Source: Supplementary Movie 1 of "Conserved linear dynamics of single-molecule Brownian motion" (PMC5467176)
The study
The authors film single fluorescent DNA molecules moving in a homogeneous fluid, track their positions, and analyse the motion both by mean-squared displacement and relative to a virtual square lattice. Polymer nanospheres serve as a control in a separate movie.

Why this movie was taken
It is an example of the raw data with the tracking overlaid. There are no cells. One purified linear ColE1 DNA molecule (6.6 kbp), covalently labelled along its length with Cy5, is in a glycerol-containing imaging buffer between a coverslip and a slide. Single panel, epifluorescence with 640 nm excitation; grey level is Cy5 fluorescence. The blue circle is the 2D position found by the tracking algorithm. Frames were taken every 6.4 ms; camera pixel size is 0.16 µm, and the large square blocks are probably single camera pixels. The file has 1091 frames but only about 364 distinct ones, so images appear to be repeated. No clock or scale bar is visible in the two frames seen.

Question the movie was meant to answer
How does a single DNA molecule's position change from frame to frame in a homogeneous fluid?

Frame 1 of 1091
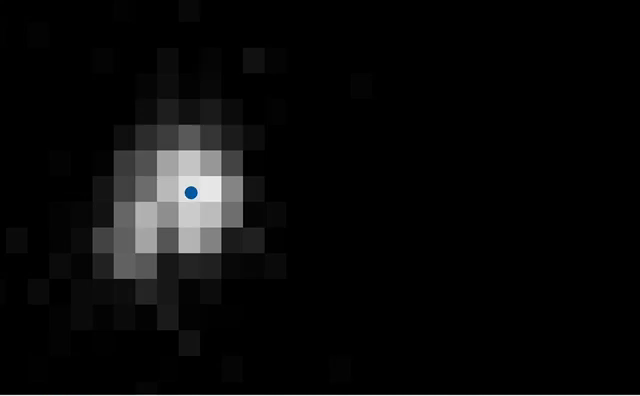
A single linear ColE1 DNA molecule, with Cy5 attached along its length, is suspended in viscous buffer and driven only by solvent collisions. Stretched out, 6.6 kbp would span about 2.2 µm, but double-stranded DNA bends over roughly 50 nm, so thermal motion should fold it into a fluctuating random coil with a radius of gyration near 0.2 µm. Two motions are therefore superimposed: the whole coil diffuses, while its segments rearrange and change its shape. Glycerol slows both. The experiment follows the first by reducing each image to one position every 6.4 ms, then asks whether the displacements fit simple Brownian motion in a homogeneous fluid.

At this moment the molecule is compact compared with its stretched length but not round: Cy5 is concentrated in one main mass, with a dimmer lobe about half a micrometre to one side, if each block is a camera pixel. The coil is probably anisotropic, with some segments extending from the denser part, although defocus and photon noise could also distort so small an image. The tracked position sits within the main mass, away from the lobe. The surrounding fluid is almost dark, so no second molecule is evident nearby. One frame cannot show movement; this is the starting position.

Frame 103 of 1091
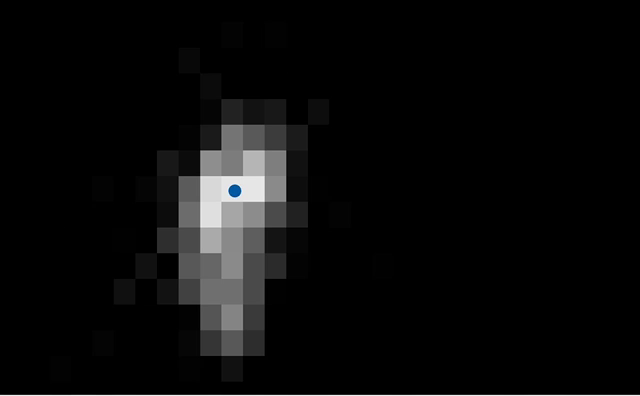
The DNA molecule wanders back and forth without a steady drift while its chain opens out. At the stated 6.4 ms per frame, about 0.65 s passes. The tracked position ends only about two camera pixels (0.3 µm) sideways of its start, yet sampled positions about 110 ms apart shift by roughly 0.1-0.4 µm and often reverse, as expected if solvent collisions drive the motion. Six sampled steps cannot test simple diffusion.

Within the first 0.1 s the lobe lengthens into a dimmer tail whose tip lies about 0.8-0.9 µm from the tracked position, and over the next few tenths of a second the tail swings round by about 45°. Its persistence makes photon noise an unlikely explanation for the earlier lobe. This is longer than I would expect from a relaxed 6.6-kbp coil, so weak flow, more than one joined molecule or an optical aberration are possible. Tracking follows the dense end, so segment rearrangement probably adds to the apparent displacement.

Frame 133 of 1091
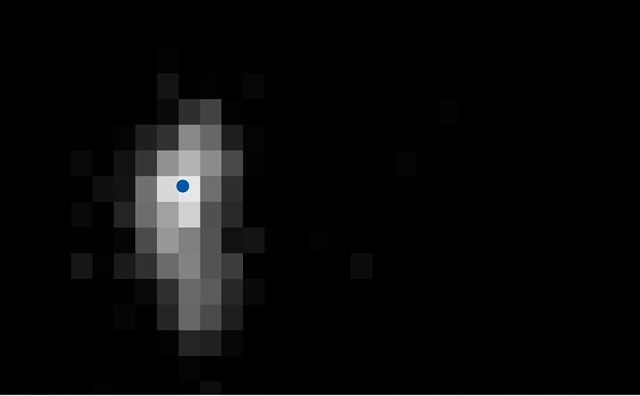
The DNA molecule first jiggles almost in place, then moves sideways as a whole. This interval lasts about 0.19 s. The tracked position moves back and forth by roughly 0.1 µm, then runs one way for about 0.1 s, ending about 0.4 µm from where it began. Solvent collisions have no memory, so such short runs are expected by chance; this one does not show flow or active transport.

The dim tail travels with the dense end, so an unconnected neighbour is unlikely. Its intensity fluctuates, briefly brightening at the far tip, perhaps as segments bunch there, though photon noise contributes. Its direction varies by only about 20°. That is not surprising over so short a time: 42-kbp DNA relaxes its shape in about 0.14 s in dilute buffer [PMC4205855], and although 6.6 kbp should relax much faster there, glycerol could slow it to roughly 0.1 s. An optical cause is less likely, because the nanospheres in the control movie stay nearly round even when out of focus; weak shear or joined molecules remain possible.

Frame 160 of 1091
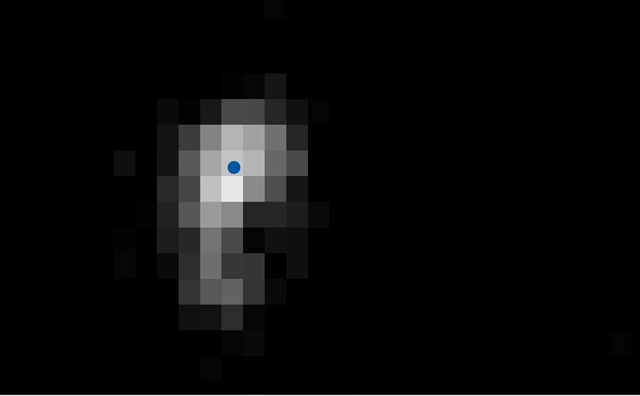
The DNA molecule continues its random walk, travelling as a whole rather than just redistributing its segments: the tail tip broadly follows the tracked dense end as both shift back and forth along the long axis. Sampled steps, about 29 ms apart, range from roughly 0.05 to 0.3 µm. Across the long axis, all but one go the same way, giving a net displacement near 0.4 µm in about 0.17 s. Independent steps of these sizes would give about the same distance, so diffusion suffices, though slow sideways drift cannot be excluded.

The chain probably also rearranges. Cy5 briefly separates into bright patches with the tracked position between them, then merges again, although photon noise contributes. By the end the dense end is broader and has moved ahead of a narrower tail, so that the axis has swung by 15-20°.

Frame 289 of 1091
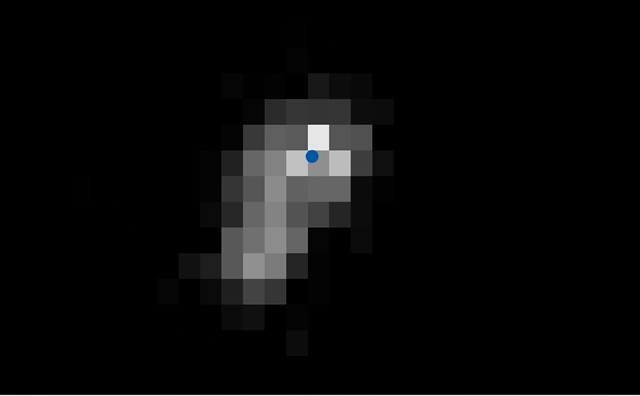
The DNA molecule keeps diffusing while its chain swings round and briefly shortens. About 0.83 s passes. Sampled steps, about 140 ms apart, range from roughly 0.1 to 0.35 µm. The tracked position ends about 0.6 µm away, close to what independent steps of these sizes predict. Motion along the original long axis reverses repeatedly, and sideways motion also turns back at times, by up to 0.1-0.2 µm; slow drift remains possible.

In the largest step both ends shift together, so the whole molecule moves. The tail meanwhile rotates by about 45° over roughly 0.6 s, then returns about halfway. Near the extreme of this turn the dense end and tail draw closer, making the image more compact, and by the end the tail has extended again, probably as thermal motion refolds segments. Such changes add internal motion to the tracked path. The tail's length remains unexplained, but it is clearly free to turn.

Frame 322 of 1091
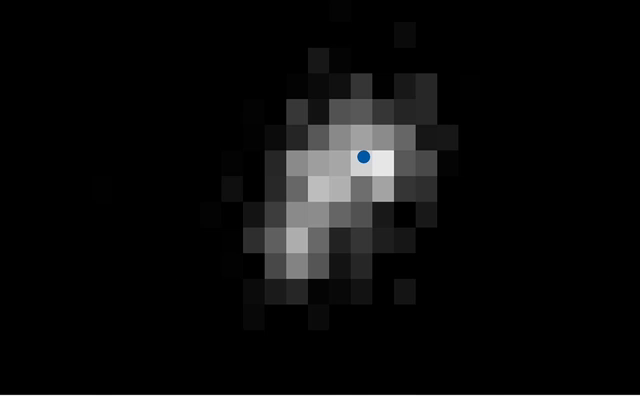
The DNA molecule jitters locally, then makes one large displacement as a whole, as an unbiased random walk can do. About 0.21 s passes. Four sampled steps of roughly 0.1 µm, about 35 ms apart, partly cancel. The next spans about 0.35 µm, and the last only about 0.06 µm. The large displacement is not a single jump: it builds up over about 60 ms from several successive steps in the same direction. The net displacement, nearly 0.4 µm, is about what six independent steps of these sizes predict.

The tail shifts the same way during the large displacement, though less far, and the axis turns by about 15°, so most of it is translation, with some segment rearrangement or rotation added. Sideways motion includes reversals of up to 0.1 µm, which slightly weakens the case for steady drift, but the net shift is still sideways and slow flow remains possible.

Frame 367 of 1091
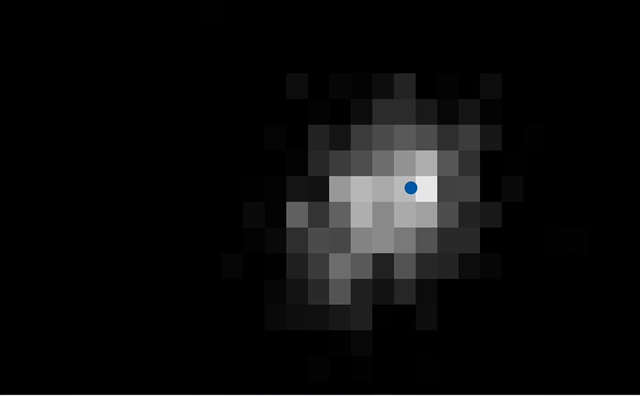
The DNA molecule continues to diffuse, with local back-and-forth motion between two larger moves. This spans about 0.29 s. Sampled steps, about 48 ms apart, are roughly 0.16, 0.07, 0.07, 0.15, 0.08 and 0.2 µm. The net displacement, about 0.4 µm, is close to what independent steps of these sizes predict. Most of it lies across the present long axis, with only a small reversal, so slow drift is still not excluded.

The tail follows the dense end, and the centre of the Cy5 moves about as far as the tracked position, so this is mostly translation. Cy5 is first split into a dense end and tail joined by a narrow neck; later the main mass broadens and the tail fades. The image also widens across the axis by about a quarter, as diffusion out of focus would produce and 2D tracking would miss, though segments may be redistributing toward the main mass too. The tail stays within about 10-15° of one orientation throughout, which remains surprising for a freely relaxing coil.

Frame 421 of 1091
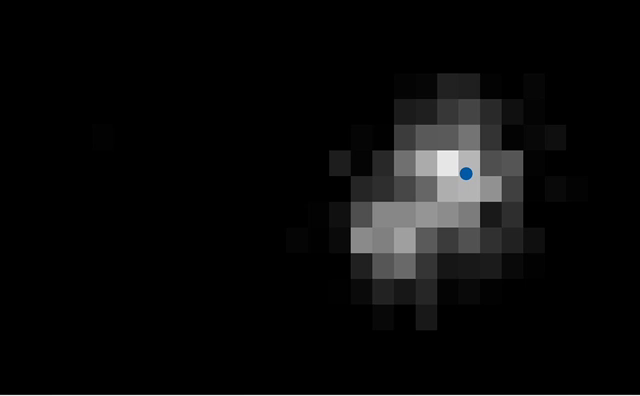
The DNA molecule keeps diffusing, its two ends moving partly independently before the whole chain shifts. This spans about 0.35 s. Sampled steps, about 58 ms apart, are roughly 0.20, 0.03, 0.18, 0.25, 0.10 and 0.20 µm. The net displacement of about 0.4 µm matches independent steps of these sizes. Most is again sideways with one small backward step, so slow drift remains possible.

During the 0.18 µm step, the dense end advances while the tail tip barely moves. In the next, largest step the tail follows, so that step is mostly translation. The lag suggests that segments stretch and then relax, although one camera pixel is 0.16 µm and photon noise blurs the detail. The tail, faint at the start, becomes distinct again and ends as a broad patch joined to the dense end at a bend. Its fading was therefore temporary, consistent with segment refolding or brief defocus, not lasting collapse or bleaching.

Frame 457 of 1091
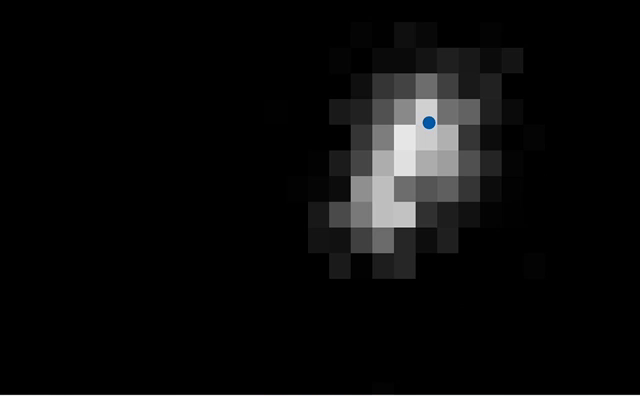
The DNA molecule moves mainly as a whole over this interval, while its image blurs and then sharpens. About 0.23 s passes. The tracked position moves roughly 0.4 µm obliquely across the long axis; the centre of the Cy5 moves about 0.3 µm and the tail tip about 0.25 µm the same way. About two-thirds of the tracked path is therefore translation, and the rest is rotation or segment rearrangement. The axis turns by only about 10-15°.

Cy5 first spreads widely in both directions, then the tail becomes for a moment as bright as the main mass, and the molecule ends in a narrower, continuous body. The temporary widening across the axis points to brief defocus, though segments may also be redistributing between the ends, and photon noise contributes.

Sampled steps, about 38 ms apart, are roughly 0.02-0.16 µm, with only a tiny reversal. The net displacement is nearly twice the independent-step prediction; one such run can occur by chance, but slow drift is also possible.

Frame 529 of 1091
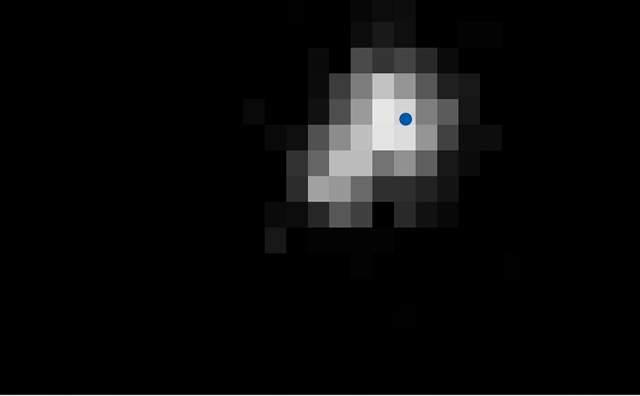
The DNA molecule keeps refolding and turning, but its tracked position gains little net distance because the steps largely cancel. About 0.46 s passes. Sampled steps, about 77 ms apart, are roughly 0.02, 0.17, 0.13, 0.26, 0.05 and 0.04 µm. The net shift, near 0.17 µm, is about half the independent-step prediction, so the longer-than-expected previous run did not continue as strong drift.

The long axis first swings by about 30° as the tail dims and the molecule shortens, then reverses. During the largest step, the tail shifts with the dense end, indicating mainly translation. In the last sampled step the tail swings by roughly 0.2 µm while the tracked dense end barely moves, and the axis ends about 15° beyond its initial tilt. This is probably rotation or segment rearrangement that the tracker largely misses. A chain that turns one way and back within a few tenths of a second is reorienting thermally, not held at one angle.

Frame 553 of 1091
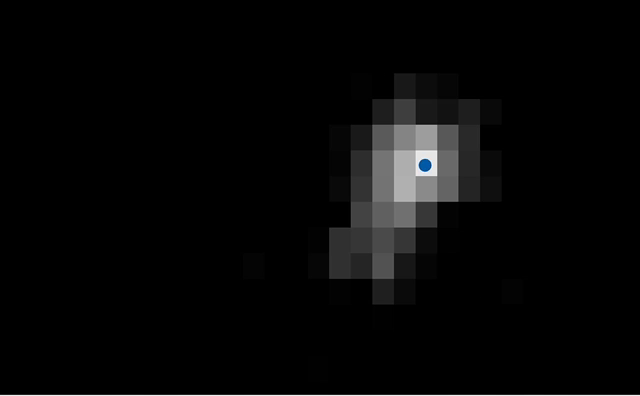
The DNA molecule first stays nearly in place, then moves and turns as a whole. This spans about 0.15 s. Over the first four sampled steps, roughly 0.06, 0.12, 0.03 and 0.13 µm, about 26 ms apart, the tracked position gains only about 0.1 µm, and for the first half of the interval the tail keeps its direction.

In the last two steps, about 0.17 and 0.13 µm, the tail tip and dense end shift the same way, with the tail moving farther, so translation is accompanied by rotation. The tail swings back by about 20°, undoing most of the previous turn, and dims relative to the dense end. This reversal supports thermal reorientation over a steady aligning flow. The net displacement, about 0.3 µm, is close to the independent-step prediction. Slow drift is not excluded.

The tail's dimming probably reflects segments folding toward the dense end or leaving focus. Bleaching cannot be judged because each image is scaled to its own brightest point.

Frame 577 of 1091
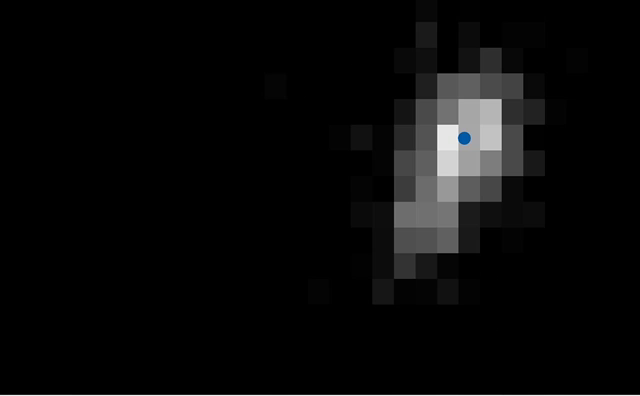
The DNA molecule unfolds its tail again, then moves mainly as a whole while continuing to diffuse. This spans about 0.15 s, with sampled steps about 26 ms apart. During the first two, roughly 0.04 and 0.12 µm, Cy5 in the tail brightens relative to the dense end. The earlier dimming was therefore temporary, probably segment refolding or brief defocus.

In the next and largest step, about 0.17 µm, tail and dense end shift together, so it is mostly translation. The dense end then advances another 0.13 µm while the tail lags, tilting the axis by perhaps 10-15°. The tail catches up during two smaller steps, restoring nearly the original tilt, as expected if an elastic chain stretches and relaxes.

The net shift, about 0.34 µm, slightly exceeds the independent-step prediction of 0.26 µm, an ordinary difference for six steps. It lies obliquely, with substantial components along and across the axis; four successive steps share a sideways direction, so weak drift remains possible.

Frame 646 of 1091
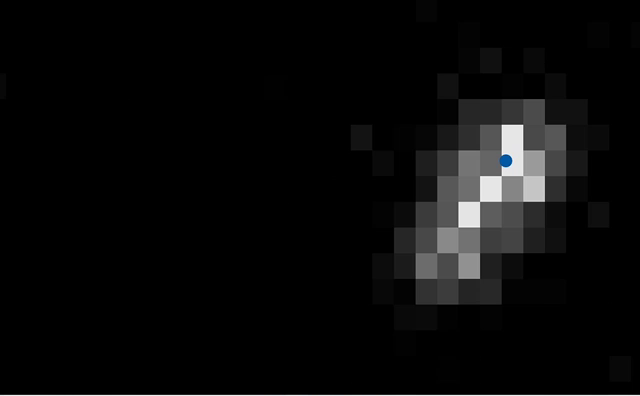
The DNA molecule keeps diffusing while its chain rotates and refolds. This spans about 0.44 s, with sampled steps about 74 ms apart of roughly 0.11, 0.11, 0.18, 0.09, 0.17 and 0.23 µm. The first two largely cancel. The net shift, about 0.35 µm, is close to the independent-step prediction of 0.38 µm. It lies almost wholly across the long axis, but sideways motion reverses several times before the last three steps agree, so steady drift could be at most a weak component.

During the third step both ends slide along the axis but move oppositely across it, turning the molecule by about 15-20°. The tilt then recovers, as expected for thermal reorientation. In the last, largest step the tail follows only partly, so translation and rotation or segment rearrangement both contribute. Cy5 ends more evenly distributed along a slightly longer body, perhaps because segments spread from the dense end, though photon noise contributes.

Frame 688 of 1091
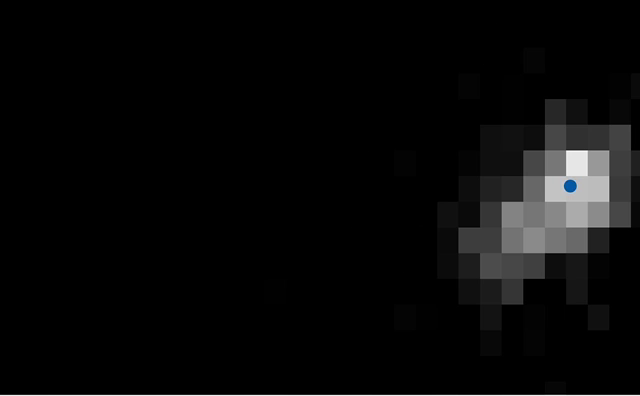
The DNA molecule turns and refolds while diffusing onward. This spans about 0.27 s, with sampled steps about 45 ms apart of roughly 0.27, 0.10, 0.14, 0.15, 0.29 and 0.19 µm. The net shift, about 0.5 µm, matches the independent-step prediction. It lies mainly across the long axis, but for about 70 ms the molecule goes back by nearly 0.2 µm, as thermal motion should allow; any steady drift must be weak.

Cy5 regathers in the dense end, so its even spread was temporary. Over the first four steps the axis turns by about 20°, then partly recovers. During the largest tracked step, the brightest segments move less than the tracked position, so internal rearrangement or localization error probably inflates it. In the last step both ends shift together, indicating translation, and the molecule ends slightly shorter, probably through segment refolding, though a tilt out of the focal plane could contribute.

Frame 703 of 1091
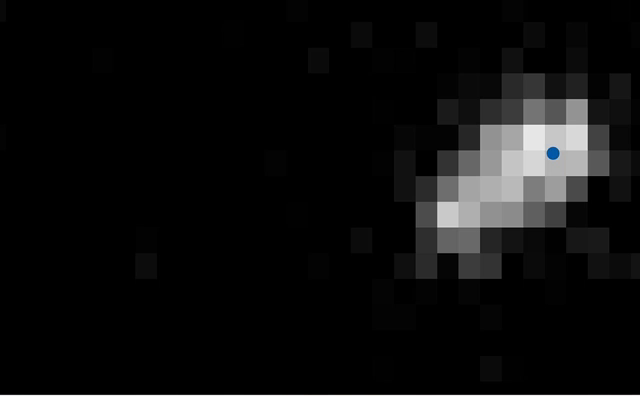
The DNA molecule moves as a whole, then stretches and turns while its tracked position stays almost still. This spans about 0.10 s, with sampled steps about 16 ms apart. The first four are roughly 0.10, 0.10, 0.03 and 0.08 µm; both ends shift together in the first, so it is mainly translation. The last two are only about 0.02 µm, too small to separate from localization error. The net shift, about 0.24 µm and mostly across the long axis, modestly exceeds the independent-step prediction of 0.17 µm, which is unremarkable for six steps.

Near the end the tail swings outward, tilting the axis by 10-15°, and Cy5 changes from two patches joined by a narrow neck to a longer, more even body. Segments have probably spread into the tail, undoing the earlier shortening. The tracker, locked to the dense end, largely misses this internal motion.

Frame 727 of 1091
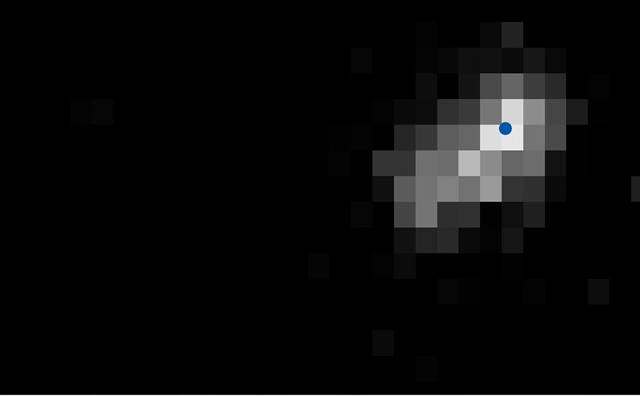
The DNA molecule moves as a whole in an unusually one-sided run while its axis swings one way and back. This spans about 0.15 s. The axis turns gradually by about 15-20° over the first half, undoing the previous outward swing, then returns to its starting tilt within about 50 ms, consistent with thermal rotation.

Sampled steps, about 26 ms apart, are roughly 0.07, 0.14, 0.06, 0.06, 0.06 and 0.10 µm. The net shift, about 0.38 µm and oblique to the axis, is nearly twice the independent-step prediction of 0.21 µm. The tail tip and the centre of the Cy5 travel almost as far in the same direction, so this is mainly translation, not refolding. A run like this can occur by chance, and weak drift also remains possible.

Cy5, nearly even along the body at first, ends more concentrated around the tracked position with a dimmer tail, although the molecule keeps almost its full length. Some segments have probably gathered at the dense end, though defocus could contribute.

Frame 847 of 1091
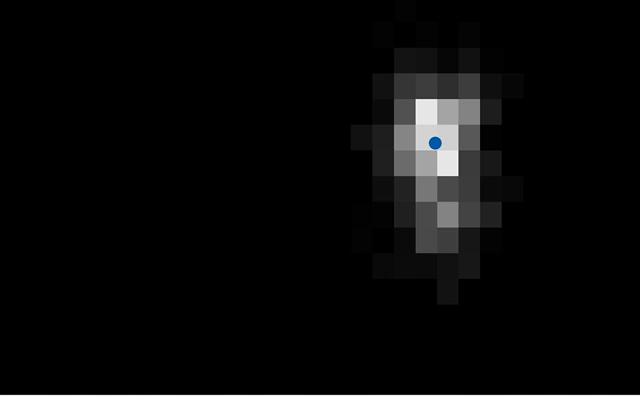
The DNA molecule makes its largest turn so far, through about 65°, and shortens as it turns, so much of its tracked path is rotation or refolding. About 0.77 s passes. Most of the turn comes in the first half, as the tail swings beneath the dense end and draws in; smaller wobbles follow. Roughly 0.55 s into the interval the tail almost disappears for a few tens of milliseconds, leaving a nearly round mass, then extends again, less far than before. By the end the tail is displaced opposite to the tracked sideways shift, so a uniform drift cannot account for the motion by itself, although drift with rotation could.

Sampled steps, about 130 ms apart, are roughly 0.14, 0.21, 0.17, 0.19, 0.19 and 0.09 µm. The third largely cancels the second; in the fifth both ends shift together, indicating translation. The net displacement, about 0.53 µm, modestly exceeds the independent-step prediction of 0.42 µm.

The spread of Cy5 along the axis falls by about a quarter over the interval. Segments are probably relaxing toward a coil, unless the chain is tilting out of the focal plane.

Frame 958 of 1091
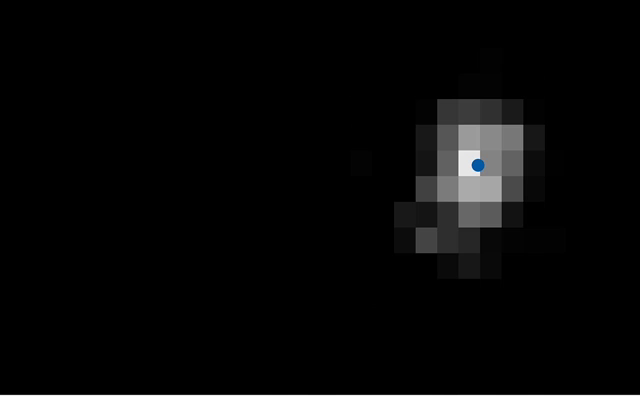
The DNA molecule shuttles along its long axis while its shortened tail swings to one side and then back across to the other. This spans about 0.71 s, with sampled steps about 120 ms apart of roughly 0.30, 0.15, 0.27, 0.38, 0.10 and 0.25 µm. Repeated reversals leave a net shift near 0.34 µm, about half the independent-step prediction of 0.63 µm, an ordinary outcome for a short random walk.

In the first step both ends move together, indicating translation. The tail then holds its tilt for about 0.3 s as Cy5 brightens along the body. In the largest step the tail and brightest mass follow only about halfway, so refolding or localization error probably inflates the tracked distance. Over the next 0.2 s the axis crosses by about 40°, and the molecule becomes almost round on the way, so the tail seems to be drawn in and re-extended as well as rotated. The molecule ends with a compact mass and faint lobe, smaller than at the start of the recording.

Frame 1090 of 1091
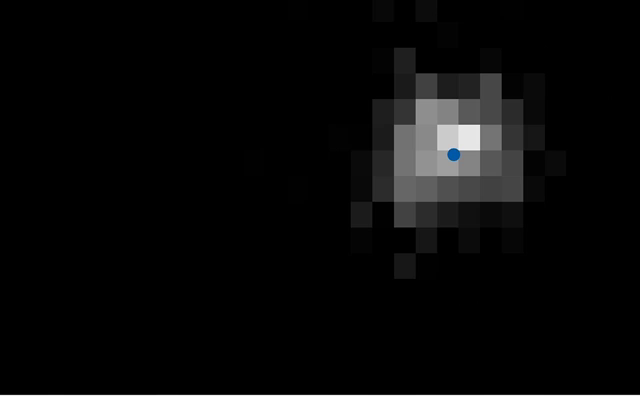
The DNA molecule draws its tail into a compact coil and stays compact for about 0.5 s, then abruptly extends and spreads again while its diffusion reverses direction. This spans about 0.84 s, with sampled steps about 140 ms apart of roughly 0.03, 0.03, 0.15, 0.11, 0.22 and 0.20 µm. The fifth step largely undoes the third and fourth, so the net shift, about 0.2 µm, is below the independent-step prediction of 0.35 µm. This gives no sign of sustained drift here.

The faint lobe disappears early and Cy5 forms a rounder mass. After allowing for the blur typical of the control nanospheres, its spread is about 0.13 µm per axis, close to the 0.12 µm expected for a relaxed linear ColE1 coil with a radius of gyration of 0.21 µm [PMC4205855]. The molecule has probably relaxed, although a tail pointing along the optical axis could look the same. A dim tail then returns within about 50 ms, on the same side as for most of the movie, and fades again. Finally, Cy5 spreads broadly around one bright spot, suggesting defocus or chain spreading; bleaching cannot be judged because each image is scaled to its own maximum.

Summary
Solvent collisions displace a single Cy5-labelled DNA molecule and also bend its flexible chain, so its centre diffuses while its shape fluctuates. If every frame is a separate 6.4 ms exposure, the movie spans about 7.0 s. The molecule starts with a short lobe and within 0.1 s extends a tail whose tip lies 0.8-0.9 µm from the tracked position. By frame 322 (2.1 s) its tracked position has moved about 1.3 µm; its net displacement is only 0.4 µm between there and frame 529 (3.4 s), then about 1.1 µm by frame 703 (4.5 s), and it returns about 0.7 µm by frame 1090 (7.0 s). The final net shift is about 2 µm.

For the first 4.7 s the molecule stays elongated with the tail on one side, although the tail swings through up to about 70°. After frame 740 it shortens, almost loses its tail for a moment near frame 813, and is compact and nearly round for about 0.5 s (frames 967-1047) before spreading again. Segment relaxation is the likely cause, although tilting along the optical axis could look similar. The tracker follows the dense end, about 0.2 µm from the centre of the Cy5 while the molecule is elongated, so its path mixes translation with rotation and refolding.

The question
The position changes in small, irregular, frequently reversing steps: between images 12.8 ms apart, typically 0.07 µm and at most about 0.23 µm. Apart from a weak reversal between neighbouring steps, as localization error or chain motion would give, successive steps are essentially uncorrelated, as in Brownian motion. Short-time motion is equal in both directions, with an apparent diffusion coefficient near 0.1 µm²/s. This is about 17 times below the value for linear ColE1 in dilute buffer, 1.6 µm²/s [PMC4205855]. The control nanosphere is also slow, near 0.07 µm²/s, so a viscous buffer is the simplest reason. The average drift, 0.3 ± 0.2 µm/s, is not distinguishable from zero.

The movie answers the question for one molecule over short times, but one 7 s track cannot test simple diffusion at longer times or the lattice analysis.

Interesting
1. The molecule is far more extended than a relaxed coil for its first 4.7 s: Cy5 spreads about 0.3 µm along the axis after allowing for blur, against about 0.12 µm expected, whereas the later compact state matches the expectation. Its size fluctuates over 0.1-0.2 s, yet the extension lasts for seconds. Fixed optical asymmetry is unlikely, since control nanospheres stay nearly round even when defocused. Weak shear or a loosely joined second molecule could explain it. Confidence: high for elongation, low for cause. Compare integrated Cy5 intensity with verified monomers, without rescaling each image, and measure flow with tracer beads.

2. Internal motion and localization error distort the shortest-time statistics: over 12.8 ms the tracked position gives an apparent diffusion coefficient of 0.13 µm²/s, but the centre of the Cy5 gives 0.10, and the two agree better by 0.1 s. Confidence: moderate. Label the two ends differently, track both alongside the intensity centroid, and compare.

3. Displacement becomes strongly unequal at longer times. Along the direction of net travel the molecule covers 3.1 µm, but perpendicular to it only 0.73 µm; over 0.8 s the mean squared displacements are 0.32 and 0.05 µm². Simulated simple diffusion at 0.1 µm²/s stays within so narrow a band in under 0.1% of runs. This also explains why motion across the tail's axis exceeds motion along it beyond about 50 ms but not at the shortest times, so rod-like friction is not the cause. Transient drift, confinement in one direction or selection of a molecule that stayed in view are possible. Confidence: high for the inequality in this track, low for cause. Compare many molecules and beads in the same field.

